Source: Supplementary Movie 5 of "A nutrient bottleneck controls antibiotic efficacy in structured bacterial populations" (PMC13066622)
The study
The authors immobilise stationary-phase E. coli in a transparent granular hydrogel and join it to a cell-free hydrogel reservoir holding nutrient and antibiotic, which diffuse in once a divider is removed. They use confocal microscopy to follow how such structured populations respond to different nutrient, antibiotic and cell concentrations.

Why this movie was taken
It is the high cell concentration condition, 10^9 CFU/mL, ten times the base condition of 10^8. The reservoir, the black region on the left, starts with 2048 µg/mL fosfomycin (about 250 times the minimum inhibitory concentration) and 0.22 mM glucose. Green is GFP made constitutively by the cells and marks live cells with intact membranes; magenta is propidium iodide, a dead cell indicator. The three stacked panels are three biological replicates. Each image is stitched from several fields of view. Kept at 37 °C; the printed clock runs from 0.5 to 24.5 h over 49 frames, about 30 min apart. Scale bar 1 mm.

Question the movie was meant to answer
At this cell concentration, do the live and dead cell signals change over time, and if so where, when and how far, and do the replicates agree?

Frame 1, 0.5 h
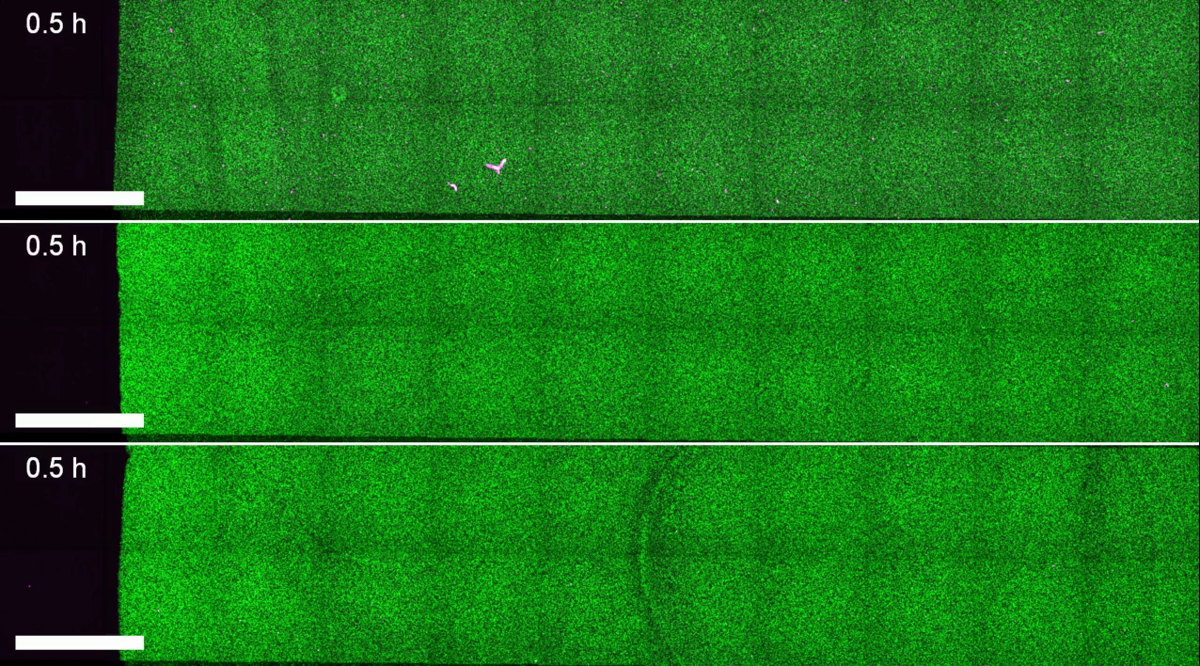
The system is a dense, immobilised population of *E. coli* that has stopped growing for lack of nutrients. Starved cells build little new wall, and fosfomycin acts on wall synthesis: it enters through sugar-phosphate transporters and blocks MurA, the first committed step of peptidoglycan synthesis. In other work, such drugs kill mainly cells that are growing, which lyse when the wall fails. Here glucose and fosfomycin diffuse in together from the cell-free reservoir, so the nutrient that wakes a cell may also make it vulnerable. Cells nearest the reservoir can take up the glucose before it reaches those behind, and at 10^9 CFU/mL that consumption should be steep. The experiment asks how far into the population waking and killing then reach.

At 0.5 h the cells are alive almost everywhere: GFP fills all three replicates right up to the reservoir boundary, and propidium iodide marks only scattered specks, with no band of death at the interface. Small molecules have probably already entered the first millimetre or so, so drug contact alone has not yet visibly breached membranes. The first replicate starts with dimmer GFP and more propidium iodide specks, perhaps a few cells dead at loading, so each replicate is best judged against its own start.

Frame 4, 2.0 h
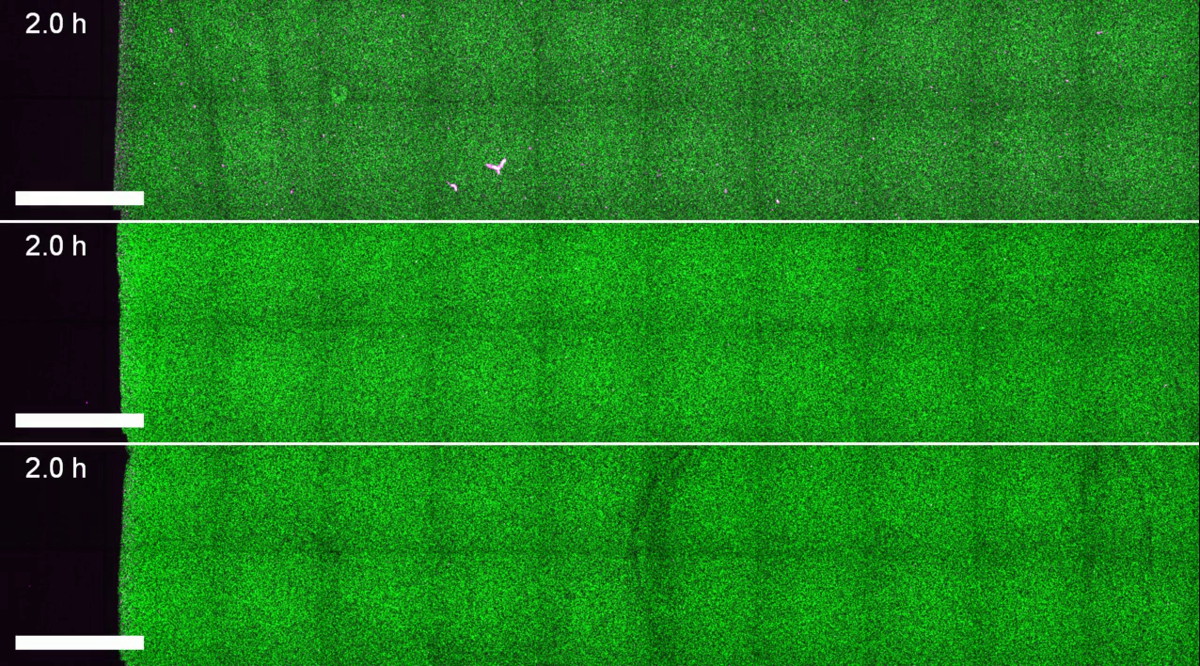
The cells at the very edge of the population have begun to let in propidium iodide. The signal starts to rise at the reservoir boundary at 1.5 h, clearest in the first replicate, and by 2.0 h forms a faint graded rim in all three, strongest at the boundary and fading out over roughly 0.1 to 0.15 mm. The rim was absent at 0.5 and 1.0 h, which argues against damage from removing the divider.

A delay of about 1 h after imaging starts fits cells that first take up glucose, leave stationary phase and restart wall synthesis. With MurA blocked, they would then run short of peptidoglycan precursors until the wall fails and the membrane opens to the dye. This remains an inference, because drug concentration is also highest at the edge. GFP in the rim has hardly fallen, so either only a minority of cells have opened or membranes admit the dye before GFP escapes.

Behind the rim, GFP persists with no second zone of death. Fosfomycin has probably gone well beyond the rim, so the narrow killing suggests that edge cells intercept most of the glucose, though deeper cells may simply be slower to respond.

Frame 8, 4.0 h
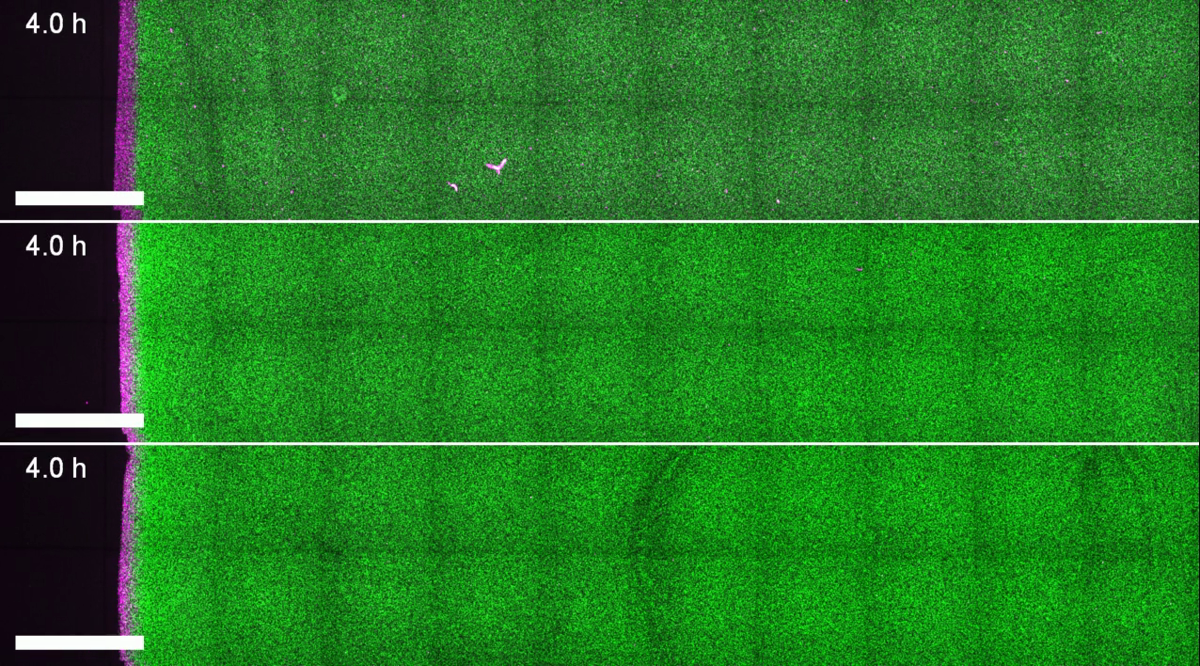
The edge cells are now dying outright, and the killed zone fills in as a gradient, most complete beside the reservoir, more than it sweeps inward. From 2.0 to 4.0 h propidium iodide rises together across the outer 0.2 mm, and GFP then falls from the boundary inward. By 4.0 h the first replicate has lost most of its GFP over the outermost 0.1 mm, while the second and third have done so over only a few hundredths of a millimetre and still carry both signals behind that. That order fits a membrane that first admits dye, then loses GFP as the cell lyses. GFP signal also begins to rise faintly in the cell-free reservoir, strongest nearest the dying cells, as expected if lysed cells release it, although scattered light could contribute. The mixed zone suggests neighbours fail at different times, probably because they leave dormancy unevenly.

Just behind the dying zone, GFP becomes brighter than in the interior, most clearly in the second and third replicates. These cells are probably receiving glucose and making protein again, before wall failure, which would support the link between waking and killing. Deeper cells form no second dead zone, although fosfomycin has probably diffused millimetres in. Their propidium iodide does rise diffusely, most in the first replicate and without GFP loss, which could be slight dye entry or background.

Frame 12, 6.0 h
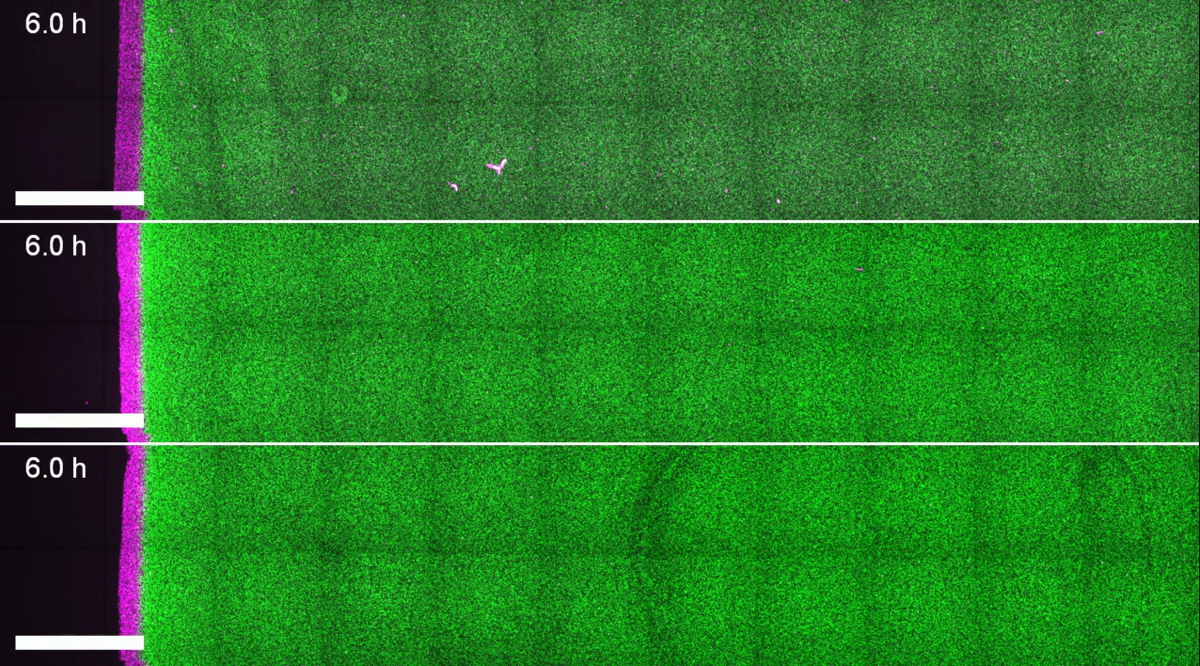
Over these two hours the cells that were still holding out at the edge die, so killing becomes more complete while its front moves inward only slowly. The zone where live and dead cells were mixed at 4.0 h turns almost wholly to propidium iodide and loses its GFP, leaving a nearly solid dead band just under 0.2 mm deep, with a thin mixed fringe. The band's inner limit advances by about 0.05 mm. The late deaths fit neighbours that wake and fail at different times, though a few survivors could go unseen.

Dead cells should stop taking up glucose, letting it reach the next layer, which probably wakes and becomes vulnerable in turn. GFP just behind the front now stands out in all three replicates, newly clear in the first, consistent with renewed protein synthesis there.

Deeper cells keep their GFP and form no second dead zone. In the first replicate, interior propidium iodide keeps rising diffusely, to about one and a half times its starting level, while GFP dims by a few percent. The rise is similar at all depths, so it does not follow the glucose; a small fraction of leaky cells or rising background dye would both fit. The replicates have converged on a similar depth.

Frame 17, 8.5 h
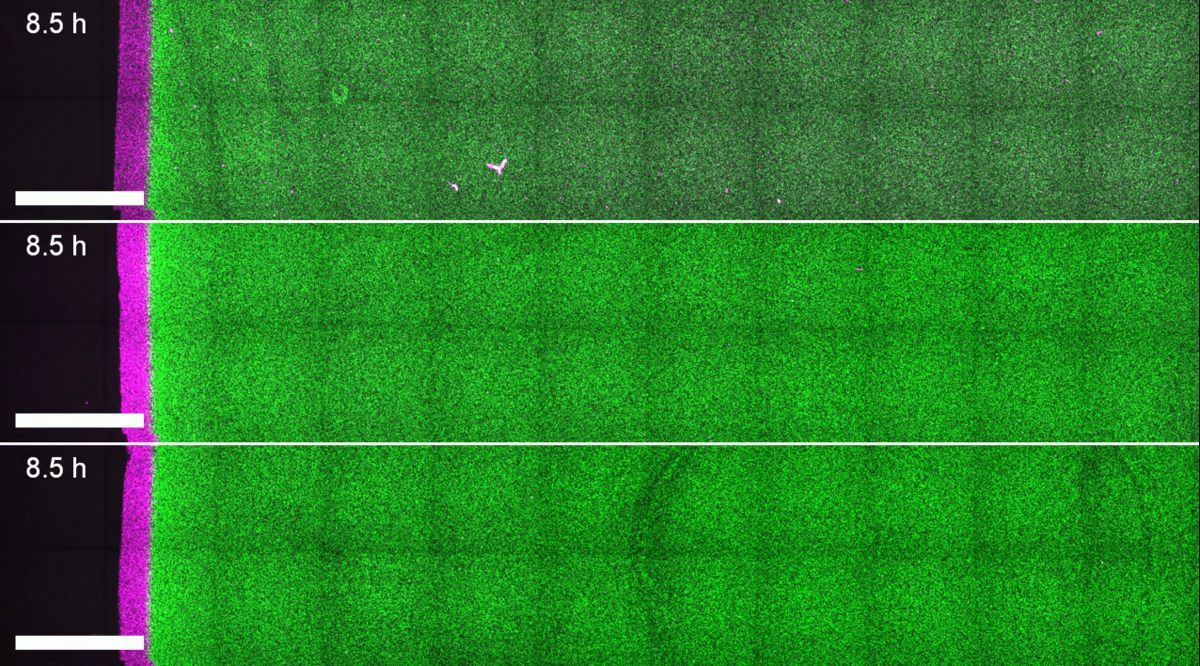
The population keeps losing live cells at the inner edge of the dead band, in a slow, fairly steady advance. From 6.0 to 8.5 h the band deepens in all three replicates from about 0.2 to 0.26 mm, roughly 25 µm per hour, a pace similar to the previous interval. At this density cells sit roughly 10 µm apart, so this is about six more cell spacings.

A small molecule should cross the dead band within minutes, so transit delay alone cannot set the pace. The amount of glucose delivered still could, because living cells at the front probably intercept what arrives, and each layer also needs time to wake, build faulty wall and fail.

The bright GFP zone shifts inward with the front, spreading a few tenths of a millimetre behind it, consistent with renewed protein synthesis. Beyond it, cells keep their GFP where fosfomycin has probably arrived, strengthening the case that drug alone is insufficient. The first replicate's interior still gains propidium iodide slowly, most at the end farthest from the reservoir, without a second dead zone. No GFP returns within the dead band, so regrowth there is not visible.

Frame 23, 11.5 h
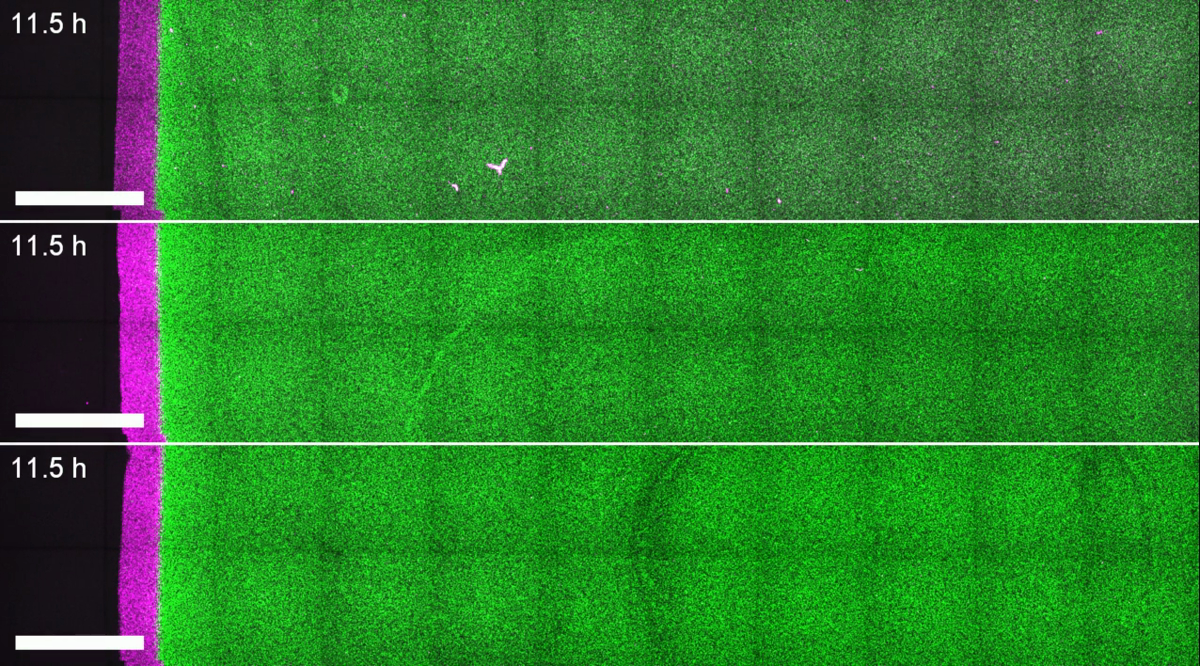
The killing front keeps moving inward, as cells at the inner edge of the dead band lose their GFP and take up propidium iodide. In all three replicates the band deepens from about 0.26 to 0.33 mm over three hours, about seven more cell spacings. The pace, 20 to 24 µm per hour, is a little below the previous 25 to 28 in every replicate. Continued advance suggests that enough glucose still reaches the front to wake new cells, perhaps helped by nutrients leaking from lysed neighbours.

GFP is still brightest just ahead of the dead band and falls off within a few tenths of a millimetre, as expected if front cells take most of the glucose. Cells there probably make protein for hours before their walls fail.

In the first replicate's interior, diffuse propidium iodide levels off well above its starting value, and at the far end it still rises while GFP dips by several percent. A slightly leaky subpopulation there is possible, but most GFP remains. GFP in the second replicate's deeper half also dims briefly, with a faint fixed arc emerging; without a matching rise in propidium iodide, focus drift, bleaching or a gel seam are likelier than killing.

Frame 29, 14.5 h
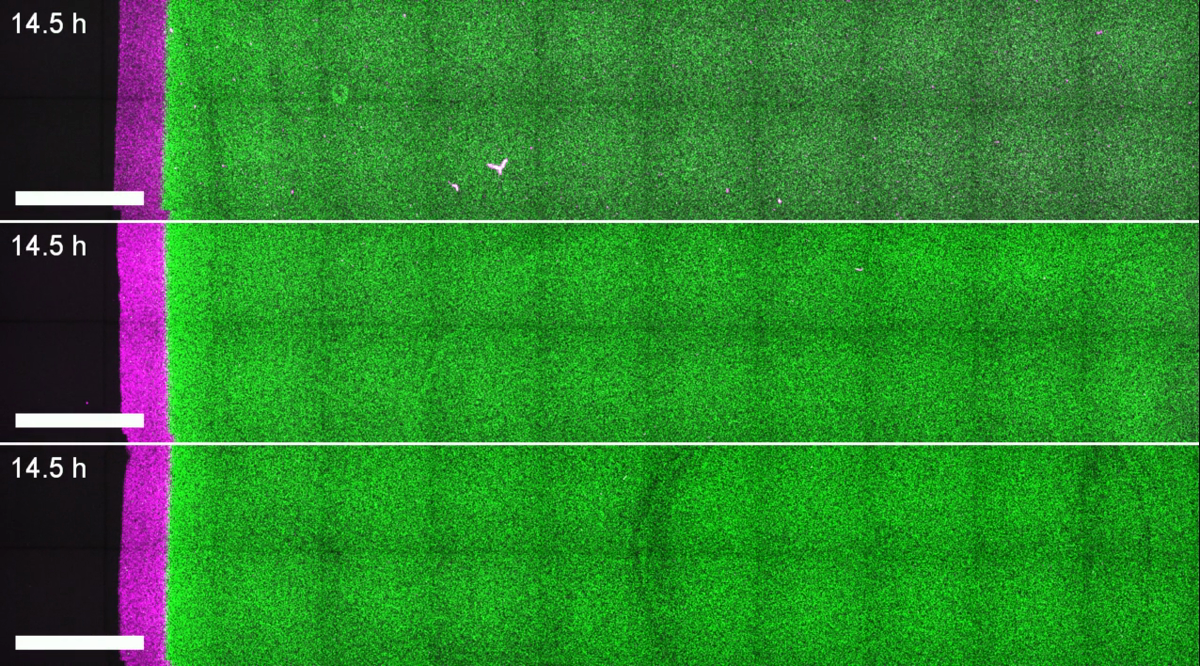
The killing front still advances, but more slowly, as cells at the inner edge of the dead band lose GFP and admit propidium iodide. In all three replicates the band deepens from about 0.33 to 0.38 mm over three hours, five to six cell spacings, and the pace drops to 17 to 20 µm per hour. Slowing in every replicate is expected if the reservoir's limited glucose is being used up and must cross a longer path to living cells.

The live-dead boundary remains sharp, with the brightest GFP moving inward just ahead of it, so the cells next in line are probably waking before their walls fail.

Inside the second replicate's dead band, a few pinpoints of GFP begin to brighten where GFP had been lost. They may be rare survivors resuming protein synthesis or starting to divide, though each is still too small and dim to be sure.

Deeper cells keep their GFP. In the second replicate, interior GFP recovers and the arc fades, so focus drift now explains both better than bleaching or a gel seam. A slight paling at that replicate's far end, without GFP loss, is too weak to call death. The first replicate's diffuse interior propidium iodide recedes slightly as its GFP recovers, so the interior is not being progressively killed.

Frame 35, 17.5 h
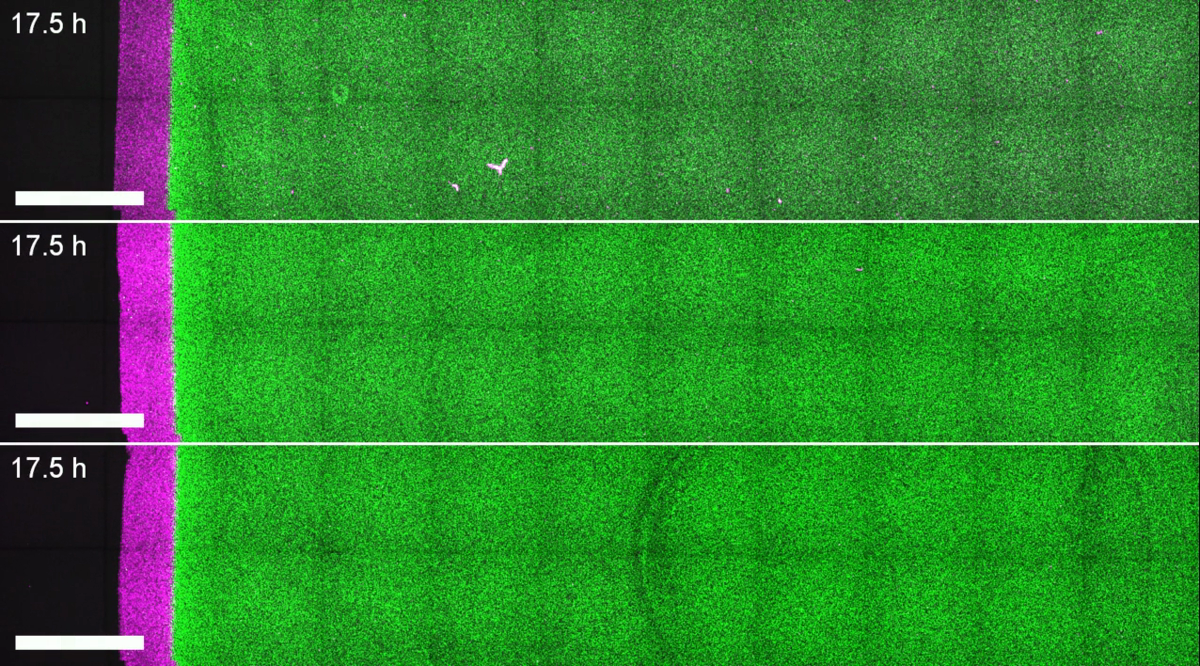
The killing front keeps creeping inward, still slowing. In all three replicates the dead band deepens from about 0.38 to 0.43 mm over three hours, four to five cell spacings, and the pace falls to 14 to 17 µm per hour. Glucose supply would explain it: by usual *E. coli* yields, 0.22 mM supports under 10^8 new cells per mL, less than a tenth of those already here, so each waking layer probably uses much of what arrives.

The thin line of cells carrying both GFP and propidium iodide persists at the boundary, brightest in the second and third replicates. These are probably cells whose membranes have just opened and whose GFP has not yet leaked out, although live and dead neighbours overlapping could look similar. GFP remains brightest just ahead of them.

Some cells in the second replicate's dead band have probably survived and resumed growth: the GFP pinpoints become more numerous and brighter at fixed places, about half a dozen against the surrounding propidium iodide. The third replicate has only an isolated spot, and the first essentially none. The spots are about a cell spacing or two across, so division itself cannot be seen.

Deeper cells show no new dead zone. The second replicate's far-end paling weakens, which argues against killing there.

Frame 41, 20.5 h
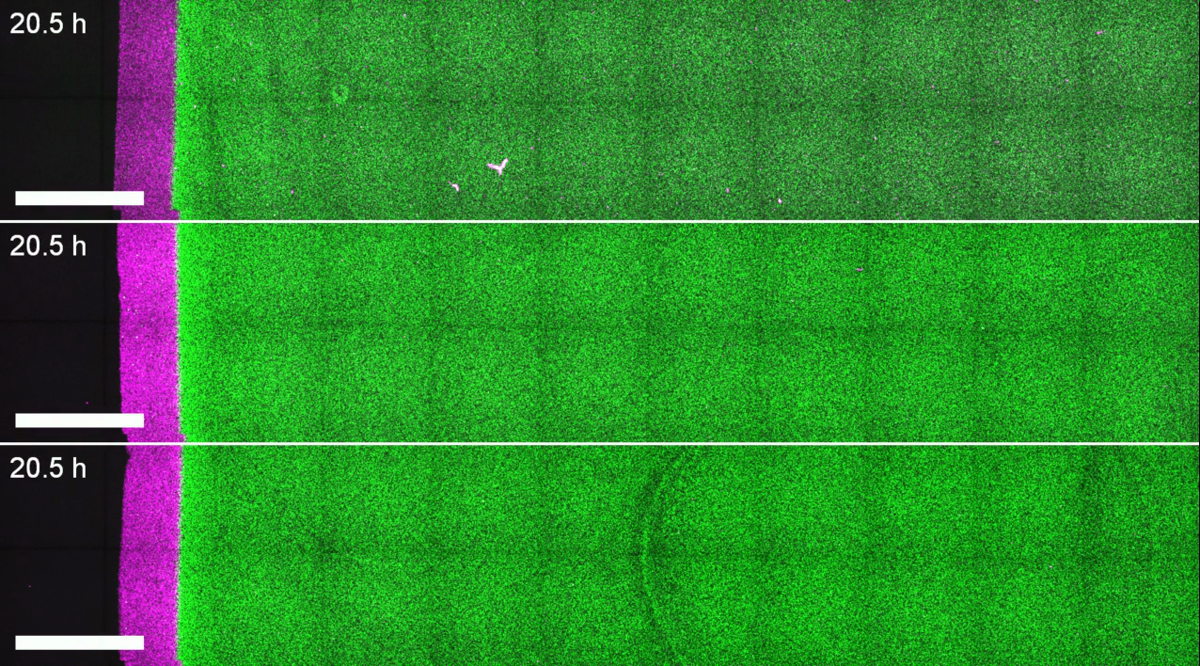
Front cells are still dying layer by layer, with no sign of stalling late in the run. In all three replicates the dead band deepens from about 0.43 to 0.47 mm over three hours, three to four cell spacings, and the pace slows again, to 11 to 13 µm per hour.

Once an initial lag of two to three hours is allowed for, band depth has grown roughly with the square root of time, which is expected if glucose diffuses from a large but progressively depleted reservoir and living front cells consume what arrives. The time each cell needs to wake and fail would add to this.

The thin line where GFP and propidium iodide overlap travels inward with the front, so cells there are probably still being breached. GFP stays brightest just ahead of it, and deeper cells show no new dead zone, still apparently protected by lack of nutrient.

In the second replicate's dead band, about ten GFP pinpoints now stand out, several still brightening, though one has vanished since 17.5 h. Survivors slowly regrowing where their neighbours lysed would fit, since glucose passes through this zone and little competition remains, but whether they are dividing or only restoring GFP is not resolved.

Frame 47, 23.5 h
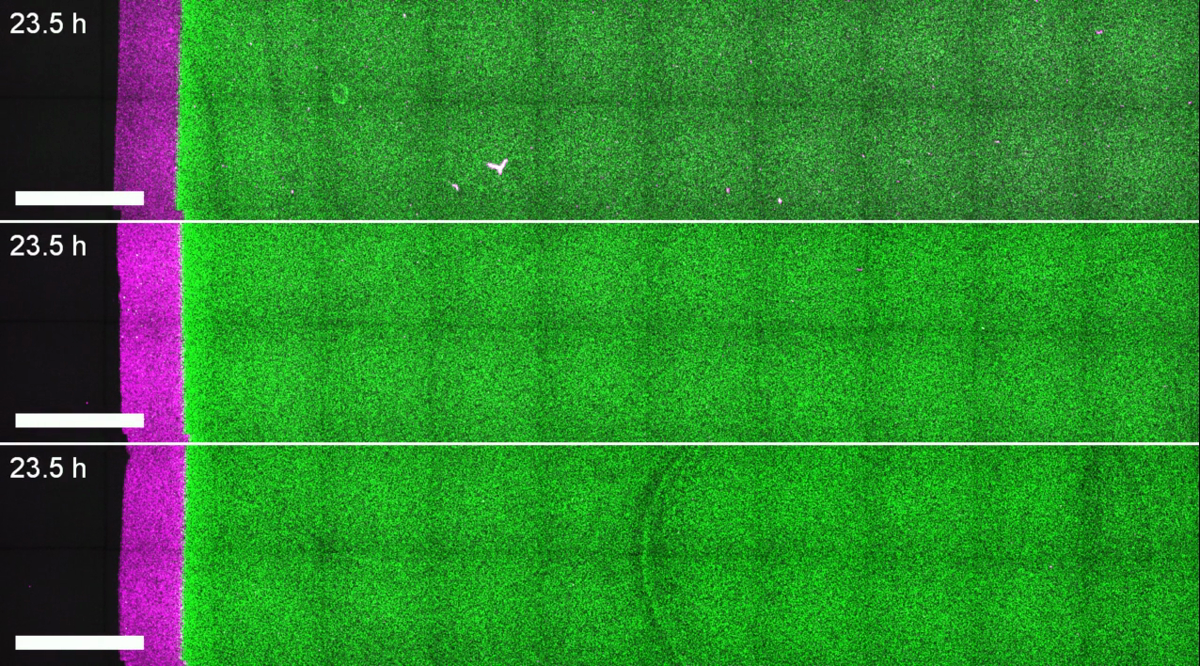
The front cells are still dying near the end of the run, and the advance is still slowing gently rather than stopping. In all three replicates the dead band deepens from about 0.47 to 0.50 mm over three hours, about three cell spacings. That keeps to the square-root trend, as expected if glucose diffuses in and living front cells consume it. The line where GFP and propidium iodide overlap moves inward with the front, and GFP stays brightest just ahead of it, so the next cells are probably still waking before they fail.

The GFP pinpoints in the second replicate's dead band persist, and some brighten further, while the third has one or two and the first almost none. Killing there is therefore probably not absolute.

The killed zone is only about 6% of the visible depth. Behind it cells keep GFP with no second dead zone, although by diffusion estimates fosfomycin has probably crossed most of the field, well above its inhibitory level. Starvation is the likeliest protection; poor drug uptake by dormant cells could contribute, and this movie cannot separate them. GFP shows these cells are intact, not that they could regrow.

